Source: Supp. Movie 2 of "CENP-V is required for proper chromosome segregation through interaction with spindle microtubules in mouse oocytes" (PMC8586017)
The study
The authors compare oocytes from normal mice with oocytes from mice lacking the Cenp-V gene, and ask what this protein does during oocyte maturation. Oocytes are collected at the germinal vesicle (GV) stage, held in prophase arrest with milrinone, then released into drug-free medium and followed live.

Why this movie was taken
It is the control (Cenp-V+/+) recording, for comparison with mutant oocytes. The oocyte was injected with mRNAs for β-tubulin-GFP (magenta, microtubules) and H2B-RFP (cyan, chromosomes). There is a single panel with both colours overlaid. Each frame is a maximum intensity projection of a confocal stack, taken every 30 min. The printed clock is in hours:minutes from the GV stage and runs from 04:00 to 15:30. Scale bar 10 µm.

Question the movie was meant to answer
In a control oocyte, how do the arrangement and position of the microtubules and chromosomes change over time, and when do any changes happen?

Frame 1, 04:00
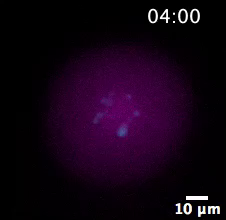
A fully grown mouse oocyte has to halve its chromosome set while giving away almost none of its cytoplasm. It has 20 bivalents (paired homologous chromosomes) and no centrioles, so in other mouse oocytes the meiotic spindle is built from many acentriolar microtubule-organizing centres, together with microtubules nucleated around the chromosomes. This mass is normally sorted into two poles over several hours. An actin-driven process then carries the spindle to the cortex, where homologues separate and a small polar body is cut off, before arrest at metaphase II. Milrinone keeps cAMP high and Cdk1 low; washing it out lets Cdk1 rise and the nuclear envelope break down. This control sets the normal timetable against which loss of CENP-V will be judged.

At 04:00 the chromosomes are condensed into a few separate clumps, spread around a central region about 20 µm across, roughly the size of a germinal vesicle. Far fewer than 20 bodies are resolved, so several bivalents must overlap or lie outside the imaged depth. Microtubules have probably started to gather among them: tubulin is about 1.5 times brighter in a central zone 20-25 µm across than in the cytoplasm farther out, though no poles or distinct asters are seen. An intact nucleus would exclude tubulin rather than concentrate it, so the envelope has probably already broken down. The chromosomes lie near the cell centre, so no asymmetry is set up yet.

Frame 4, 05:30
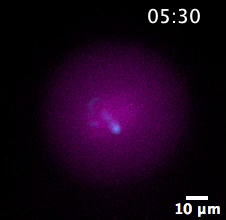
The chromosomes are being gathered by a microtubule mass that is still building and has no poles yet, so the oocyte is in early prometaphase I. By 05:00 the visible clumps form an arc along one side of a tubulin-rich centre. By 05:30 most of the chromatin that can be seen lies in a compact bar 11-13 µm long, with fainter chromosomes still several micrometres to one side. In other mouse oocytes, bivalents are pushed to the surface of a microtubule ball and form a belt there before they biorient; the arc fits that stage, and the bar may be the belt seen partly edge-on rather than a metaphase plate. Total H2B signal falls by about half between 04:00 and 05:00, then recovers. Chromosomes cannot be lost and regained, so part of the set probably lay too deep or outside the stack, and the arc and bar may be incomplete views.

Tubulin now clearly concentrates around and beside the bar, supporting the earlier inference that the envelope had broken down. The general rise across the cytoplasm probably reflects continued translation of the injected mRNA, but the central enrichment, about twice the cytoplasm, suggests local polymerization. MTOCs probably drive much of it, with help from chromatin; how far Ran-GTP matters is less certain, since in one mouse study the first meiotic spindle formed without its normal gradient [PMC2556383]. The chromosomes remain about 6 µm from the cell centre, so migration has not visibly begun.

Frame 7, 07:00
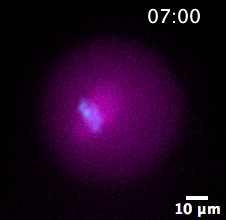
The oocyte is turning its pole-less microtubule mass into a two-sided spindle, and the chromosomes are congressing between the two halves, so it is now in mid-to-late prometaphase I. Chromatin goes from an irregular, branched mass at 06:00 to a C-shape at 06:30, then to a fairly straight band about 16 µm long and 8 µm wide at 07:00. The reopening supports reading the 05:30 bar as a transient arrangement rather than a plate. Tubulin strengthens most clearly by 06:30 and now flanks both faces of the band, with the larger share toward the cell centre.

Sorting of antiparallel microtubules, in other mouse oocytes by kinesin-5, probably separates the MTOCs into two poles. The poles here are still broad and unfocused, and the band's thickness suggests that alignment is incomplete. The chromosomes now lie about 10 µm off-centre, against about 6 µm at 05:30, and the whole tubulin mass shifts by a similar amount, from about 1.5 to 6 µm. The spindle and chromosomes are therefore displaced together, which fits the start of migration better than rearrangement within the spindle, although rolling of the cell in depth could also shift both in projection.

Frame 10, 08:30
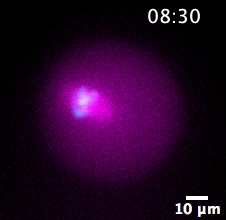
The oocyte is packing microtubules into a denser two-sided spindle and turning it to point at the nearer cortex. Tubulin around the chromosomes rises from about 2.2 times the cytoplasm at 07:00 to 2.5 times at 07:30, then only slightly more, to about 2.7 times at 08:30. The cytoplasm brightens much less, so the early step reflects added or bundled polymer more than new GFP-tubulin. In other mouse oocytes, kinetochore fibres become more stable as meiosis I advances.

The projected spindle axis swings by about 80°, roughly half of it before 08:00 and half after. It changes from lying about 65° away from the cell radius to lying nearly along it, from near the cell centre toward the closest cortex. The spindle's position moves around the cell by only about 15°, so in-plane rolling of the oocyte cannot explain the swing. The chromosomes lie about 14 µm off-centre and the tubulin mass about 10 µm, each about 4 µm farther out than at 07:00, consistent with early migration. In other oocytes, Formin-2-dependent actin moves the spindle pole-first along this axis, but actin is not visible here.

The chromatin broadens from a band to an oval, then to an uneven mass with a lobe reaching into the inner half. Some bivalents may still be off the equator, or the plate may be tilted in projection, so metaphase I is not yet certain. Homologues have not separated.

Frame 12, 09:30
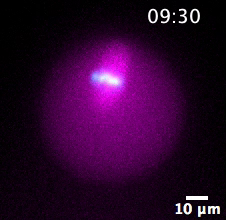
The oocyte has now completed a bipolar spindle with its bivalents aligned at the equator, which fits metaphase I, and its outer pole has come close to the cortex. The uneven mass resolves by 09:00 into a bar, and by 09:30 into a straighter plate about 15 µm wide and 6-7 µm thick, nearly perpendicular to a spindle roughly 30 µm long. Balanced pulling on paired homologues probably holds them there. One end of the plate extends past the densest tubulin, so a few bivalents may still lie at the spindle's edge; homologues remain together.

The outer pole now reaches within a few micrometres of the cell edge. The middle of the spindle moves from about 10 to 14 µm off-centre and the chromosomes from about 14 to 15.5 µm, so the spindle as a whole has advanced outward while also lengthening by a few micrometres. This supports continuing migration, though a less foreshortened view could contribute. The spindle's position and axis both swing by more than 60° around the cell in this hour, so the whole oocyte may have rolled.

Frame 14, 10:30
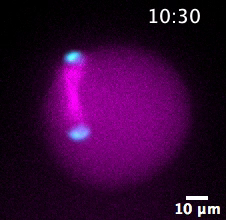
The oocyte has passed anaphase I: its homologues have separated into two compact groups, one at the cortex and one inside the cell. The plate is still intact at 10:00, about 17 µm off-centre in a spindle of much the same size and strength, so the separation began and reached about 35 µm within 30 minutes, far faster than spindle assembly. This agrees with other mouse oocytes, where anaphase I lasts about 25 min [PMC6168559]. There, APC/C-Cdc20 destroys securin and cyclin B1, freeing separase to cut arm cohesin, while shugoshin-PP2A protects the centromeric cohesin that keeps sisters paired.

The gap now exceeds the earlier 26-30 µm spindle, so the spindle has elongated, probably through sliding of antiparallel microtubules. Tubulin is concentrated in a bundle 4-5 µm wide between the groups, the central spindle that helps position the cleavage furrow. No chromatin is seen trailing in it.

The outer group lies at the cell edge; the inner one is about 19 µm off-centre, because the spindle runs along one side of the cell rather than straight inward. The point midway between the groups is only about 3 µm farther out than the plate was, so elongation delivered most of the outer set's approach in this projection. A second, actin-driven phase of spindle migration follows anaphase onset in other oocytes [PMC6168559] and may have added to it. No separate polar body is resolved yet.

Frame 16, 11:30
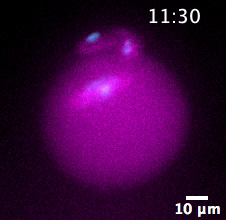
The oocyte completes its asymmetric first division and starts building the meiosis II spindle within an hour. At 11:00 the outer homologues sit in a budding polar body, and the central spindle has pinched to a strand about 3 µm wide, as expected when an actomyosin ring closes around it. The inner set, still about 33 µm from the outer one, now lies only about 7 µm from the cell centre, as the elongated spindle points more directly inward. By 11:30 the strand is gone and a polar body caps the oocyte, though complete abscission cannot be judged.

Tubulin re-forms around the chromosomes kept in the oocyte as a spindle about 25-28 µm long, roughly parallel to the cortex, far faster than in meiosis I. The retained chromatin becomes dimmer and looser but no round nucleus appears. In other mouse oocytes there is no full interphase, but chromosomes partly decondense for about 40 min before individualizing in prometaphase II [PMC6680117]. The chromatin here is spread along the spindle rather than aligned across it, so the oocyte is at that transition or in prometaphase II. It also moves back outward, to about 15 µm from the cell centre, possibly through Arp2/3-driven actin flow or as the spindle remnant releases.

Two chromatin masses, about 16 µm apart, now appear in the cap. Together they hold a similar share of the H2B signal to the single polar-body mass at 11:00, so the polar body's own set has probably dispersed, although projection leaves their exact compartments uncertain.

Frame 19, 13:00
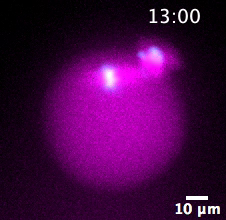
The oocyte has finished its meiosis II spindle and lined up the chromosomes it kept, reaching a metaphase II arrangement about 2.5 h after anaphase I, whereas meiosis I took over 5 h to get there. The chromatin becomes a bar across the spindle by 12:00, is kinked at 12:30, and by 13:00 forms a compact plate about 11 µm long. This matches other mouse oocytes, where meiosis II congression takes about 70 min against about 4 h in meiosis I [PMC6680117]. The spindle keeps a length near 24 µm, and its brightening follows that of the cytoplasm, so the rearrangement of chromosomes, not a further gain of polymer, is the main change. Sister kinetochores now probably attach to opposite poles, with centromeric cohesin resisting the pull. In other mouse oocytes, Emi2 then restrains APC/C; whether this plate is arrested needs later frames.

The spindle stays roughly parallel to the cortex and settles closer to it, as its plate goes from about 15 to 20 µm off-centre. The polar body shifts around the oocyte by about 30°, while the spindle axis turns by about 12°, so the two do not move as one; rolling of the oocyte could be only part of this.

The polar body also retains the capacity to polymerize microtubules: tubulin becomes dense there by 12:30, with shifting chromatin clumps around it. These clumps are probably scattered polar-body chromosomes, not a second division of the oocyte. The apparent contact between the two tubulin masses may be projection overlap.

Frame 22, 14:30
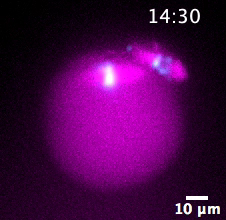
The oocyte is holding its metaphase II plate, which now supports the arrest that was only possible at 13:00. Over 1.5 h the sister chromatids stay in one bar about 11-12 µm across, and the spindle keeps its place, length and axis near the cortex, about 21 µm off-centre. Spindle tubulin brightens only in step with the cytoplasm, so the amount of polymer looks steady. In other mouse oocytes, Emi2, supported by Mos-MAPK signalling, holds APC/C inactive until sperm-triggered calcium destroys Emi2. The spindle half nearer the polar body looks longer, though tilt in projection could explain this.

The polar body is more dynamic. Its scattered chromatin gathers mostly between two tubulin masses by 14:00, more clearly at 14:30, with one small piece left at its tip. This resembles a crude bipolar spindle, perhaps because the polar body inherited enough Cdk1 activity and spindle factors. It also spreads into a flat cap about 28 µm long, possibly pressed beneath the zona. A gap now separates its tubulin from the oocyte spindle, so the earlier contact was probably overlap.

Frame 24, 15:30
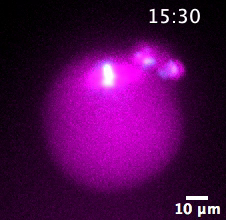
The oocyte stays at metaphase II while its polar body pulls its own chromatin apart, so the two compartments are now behaving independently. The retained sisters remain in one plate about 11-12 µm long, across a spindle about 25 µm long beside the cortex. This has now lasted 2.5 h since 13:00, strengthening the case for arrest. The half away from the polar body looks fuller only because the whole cell has brightened to the limit of the display; relative to the cytoplasm its tubulin is unchanged, as expected of a spindle at steady state.

In the polar body, the chromatin between the two tubulin masses splits by 15:00 into groups about 8 µm apart, reaching about 11-12 µm by 15:30, each overlapping one mass. This resembles a crude anaphase, perhaps because Cdk1 or Emi2 activity is not sustained there. However, tubulin is weak between the groups, with no clear central spindle, and the body becomes two-lobed, so fragmentation is equally possible. The oocyte's failure to follow suggests that little cytoplasm is shared, consistent with completed abscission, though the membrane is not labelled and the two tubulin signals again overlap in projection at 15:30.

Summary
A mouse oocyte must halve its chromosomes yet keep nearly all its cytoplasm, so it builds a spindle without centrioles and divides beside the cortex. Here, condensed chromosomes lay scattered near the centre at 04:00, around tubulin that was already enriched. A pole-less microtubule mass gathered them by 05:30, became two-sided by 07:00, turned toward the nearer cortex by 08:30, and formed a bipolar spindle with an equatorial plate by 09:30. This slow assembly probably reflects MTOC sorting and gradual stabilization of kinetochore attachments.

Between 10:00 and 10:30 the homologues separated to about 35 µm, linked by a central spindle. In other oocytes, APC/C-activated separase triggers this step. The outer set reached the cortex and entered a budding polar body by 11:00; the midzone strand was gone by 11:30. The retained chromosomes formed no visible nucleus, gained a new spindle within an hour, and aligned by 13:00. That plate held until 15:30, consistent with metaphase II arrest, while the polar body's chromatin split into two groups.

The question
The movie answers this clearly for the main sequence, and fairly well for position. Chromosomes go from scattered and central (04:00), to a band flanked by microtubules (07:00), to an aligned plate (09:30), to separated homologues (10:30), to a cortical metaphase II plate (13:00-15:30). Microtubules go from a central haze to bipolar spindle, central spindle, then second spindle. In projection, the chromosomes moved outward from about 6 µm off-centre at 05:30 to 10 at 07:00, 14 at 08:30 and 17 at 10:00, and the whole spindle moved with them. This supports gradual migration before anaphase, with spindle elongation adding most of the final approach; cell rolling and tilt limit the exact distances. Some chromosomes are probably missing from the earliest views, so early gathering is less certain. Thirty-minute sampling misses anaphase onset. Envelope breakdown is inferred, and one control oocyte cannot show variability or CENP-V's role.

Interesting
First, polar-body chromatin gathered between two tubulin masses by 14:30 and split by 15:30, while the oocyte's plate held. The polar body may lack sustained Emi2 activity, or it may be fragmenting. I am confident of the split, not its cause. Membrane and kinetochore markers, an APC/C reporter and a caspase sensor would distinguish these.

Second, the second spindle reached a plate about 2.5 h after anaphase I, against more than 5 h in meiosis I. Other mouse oocytes show the same contrast, with congression of about 70 min against about 4 h [PMC6680117]. Fast recovery of Cdk1 activity, pre-sorted MTOCs or simpler chromosome geometry could explain this; a Cdk1 sensor and MTOC marker imaged every few minutes would test it.

Third, the inner chromosomes moved from about 7 µm from the oocyte's centre at 11:00 to about 15 µm by 11:30 and 20 µm by 13:00, beside the cortex. Actin flow may return them; spindle rotation or cell rolling could contribute. I am moderately sure. Three-dimensional tracking with cortical landmarks and acute Arp2/3 inhibition after anaphase would test this.

